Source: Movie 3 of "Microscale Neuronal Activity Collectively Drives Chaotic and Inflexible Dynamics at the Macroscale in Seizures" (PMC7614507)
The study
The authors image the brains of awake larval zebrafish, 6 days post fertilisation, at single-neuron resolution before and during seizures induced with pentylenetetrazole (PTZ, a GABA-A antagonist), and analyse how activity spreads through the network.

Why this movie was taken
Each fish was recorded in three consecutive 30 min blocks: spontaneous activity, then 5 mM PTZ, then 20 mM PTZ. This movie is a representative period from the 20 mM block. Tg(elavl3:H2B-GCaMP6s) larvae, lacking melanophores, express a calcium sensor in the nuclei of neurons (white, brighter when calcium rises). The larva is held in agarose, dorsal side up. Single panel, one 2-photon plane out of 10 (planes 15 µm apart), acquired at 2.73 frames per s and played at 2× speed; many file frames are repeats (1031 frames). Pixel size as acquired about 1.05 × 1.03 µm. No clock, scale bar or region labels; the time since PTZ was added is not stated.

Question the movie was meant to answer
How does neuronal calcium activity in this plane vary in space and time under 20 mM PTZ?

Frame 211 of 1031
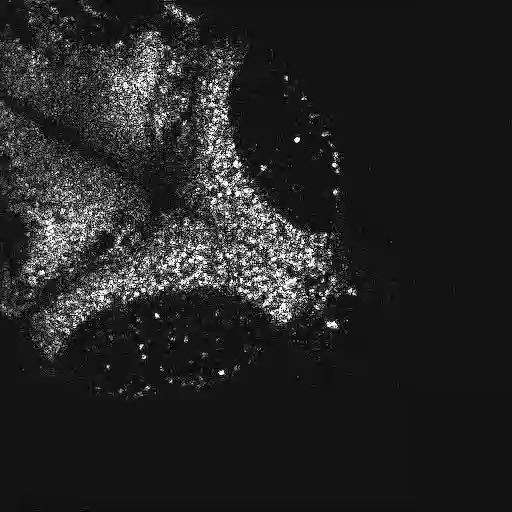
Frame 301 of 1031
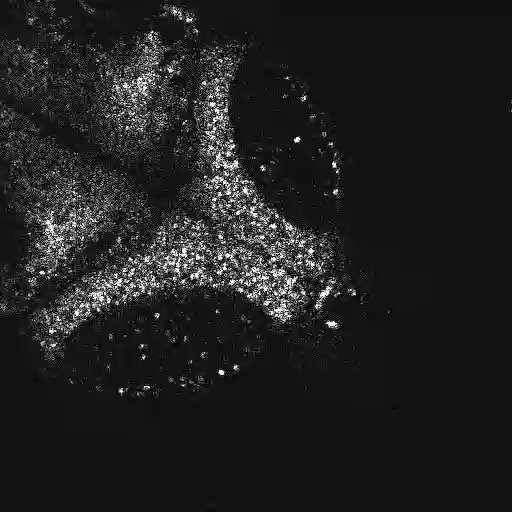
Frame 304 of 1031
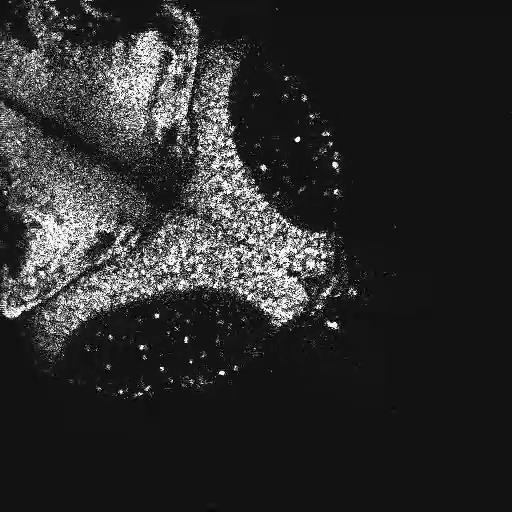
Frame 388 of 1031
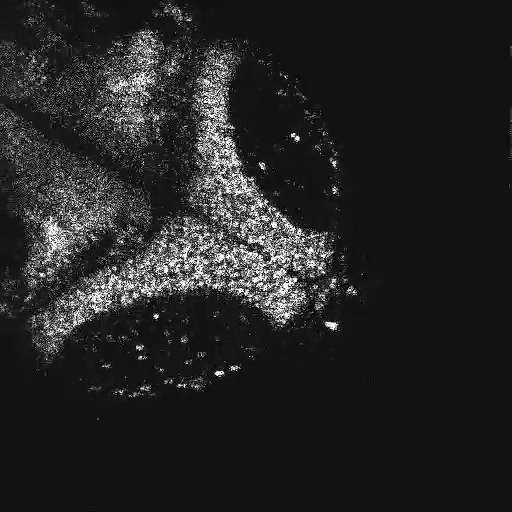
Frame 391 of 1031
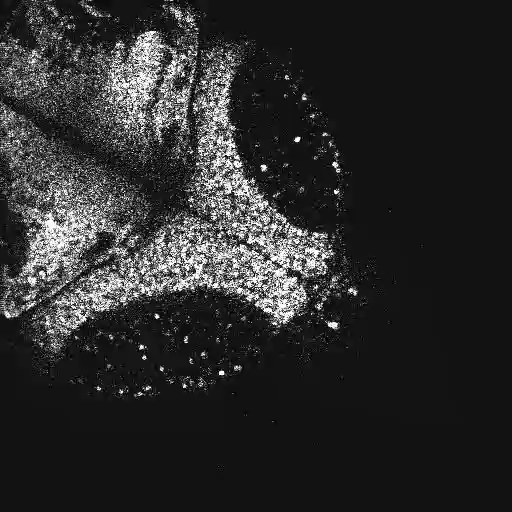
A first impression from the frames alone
The tectum holds a raised calcium level while the hindbrain lobes keep cycling down to lows. Seen: at frames 324, 383 and 388 the lobes are nearly as dim as at frames 295-301, yet both tectal layers, most clearly toward their front, are much brighter than at 295-301. The notes record bursts added on top of this floor, without higher average lobe brightness. The same discharge rhythm thus coexists with two tectal levels. Inference: with GABA-A inhibition weakened, the tectum may enter a self-sustained or more excitable state lasting tens of seconds, instead of passively following a shared discharge. Slow nuclear clearance alone is a poor explanation, because earlier bursts spaced as closely did not build such a floor. A slow change of depth (separate finding) is the main competitor.

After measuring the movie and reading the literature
Tectum stays active while hindbrain lobes fall quiet
In one drug-treated fish, the visual midbrain once stayed brighter than usual for about half a minute or more while the neighbouring hindbrain lobes kept dimming between shared bursts; extra midbrain firing is the likeliest reason, but its cause is untested and similar midbrain activity is already known in this seizure model.

This is one strong episode in one plane of one fish (1 of 3 movies). Spike inference, registration in depth and hindbrain silencing could not be run, so the cause is untested.

The tectum and the hindbrain (cerebellar) lobes share a discharge roughly every 5-15 s, assuming every file frame is one acquisition; no decoded frame repeats its neighbour.

The observation is largely real. From frame 304 the tectum stays bright while the lobes keep dimming. When the lobes are equally dim, mid and posterior tectum average 125.5 grey levels (8 frames, two troughs), against 103-116 in three earlier stretches and 106 in 456-599. Lobe mean brightness is not raised. But the reader's baseline, 295-301, is an unusually deep tectal trough; the rise is not stronger toward the front; the floor almost closes at 387; and it continues to about 447 with the lobes quiet. A milder episode occurs at 21-60. The tectal level often wanders from that of the lobes, with one large excursion.

Depth is the obvious worry, and the movie has its own positive control: a focus jump near 600-630 drops the nuclear pattern match to 0.75-0.82. Around the window it stays 0.94-0.98, with a 2-3 point dip in posterior and anterior tectum that leaves a slight shift possible.

Slow calcium clearance is a poor account in linear models, which leave +9 to +18 levels, though richer lobe terms shrink the largest residual to about +9 to +11. The same nuclei can clear quickly: after the burst at 283, 94% of 257 dimmed, by a median of 31 levels; after 307, 69% did, by 8. Against this, region averages dim as little after bursts at 25, 233 and 579, outside the window. Continued firing or input remains the simplest reading, at about 60%.

Self-sustained excitability from lost inhibition is not shown. External drive would look the same, the shared bursts still set the main peaks, and no separate mid/posterior tectal peaks were found inside the window. Against surrogates, 2 of 4 traces pass (p 0.013-0.158), so a chance extreme of ordinary tectal fluctuation is a serious rival. Movies 1 and 2 lack the rhythm needed to test it.

The paper plots a long plateau in one unlocated neuron (Fig 1E) and oscillations on raised whole-brain levels (Fig 7); no regional comparison was found. The nearest opened paper, PMC6424556, has coactive tectal ensembles between generalised events; PMC6707163 has tectum-selective preictal activation. Only the timing is left as new.

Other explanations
1. Chance maximum of continual slow tectal fluctuation, no special state (about 18%). For: surrogate p 0.013-0.16, weaker episodes, region falls as small elsewhere. Against: abrupt step, both halves.
2. Change of depth (about 12%). For: pattern match dips 2-3 percentage points in posterior and anterior tectum around the window; some static or neuropil bright spots rise 3-4%. Against: the test detects a real focus jump near 600-630 (match 0.75-0.82), while around 304-390 it stays 0.972/0.975 mid, 0.943-0.957 post and about 0.94 anterior; other spots fall or stay flat; sideways shift <=0.05 px; lobe match does not drop at onset (0.992).
3. Summed slow nuclear calcium (about 10%). Against: lobe-driven models with decay 2-40 s leave +13 to +18; a second component up to 160 s leaves +9 to +11; earlier trains do not build as much. For: adding several lobe-derived terms cuts the largest 86-frame residual to +8.8 mid/post and +10.7 anterior; larger tectal bursts or nonlinearity were not modelled.
4. Gain, laser or encoder change: excluded as main cause; lobes do not brighten, background stays 18-19.

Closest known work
Nearest: PMC6424556 (opened). PTZ larvae; tectal periventricular neurons form more and larger coactive ensembles between brain-wide ictal events, with the cerebellum as reference. Same: tectal activity while the cerebellum is between discharges. Differs: localised ensembles; no tectum-wide floor lasting tens of seconds in the passages read. 
PMC6707163 (opened): 20 mM PTZ; before generalisation, activity of active neurons rises significantly only in the optic tectum. Differs: preictal, period averages. 
PMC9139036 (opened): tectum affected at the lowest doses; at 15 mM the exception to the later frequency decline. Differs: peak frequency, not floor. 
PMC6124808 (opened): modelling of PTZ seizures, tectum a hub. Differs: spectral power, minutes. 
PMC5465210, PMC7829467, PMC8184515: listed only, not opened.
Left as new: only the timing, one tectum-wide raised episode during an ongoing hindbrain rhythm.

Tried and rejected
Repeat-frame check: 344 distinct frames rejected. Sideways motion: none. Gradient to the front: rejected. One- and two-time-constant summation: insufficient. Gain change: rejected. Tectal peaks without a lobe peak: seven in mid/post over the movie, 0 inside 304-390; two small anterior ones at 321 and 375, so separate tectal bursts do not clearly explain the floor. Same regions in Movies 1 and 2: not informative.

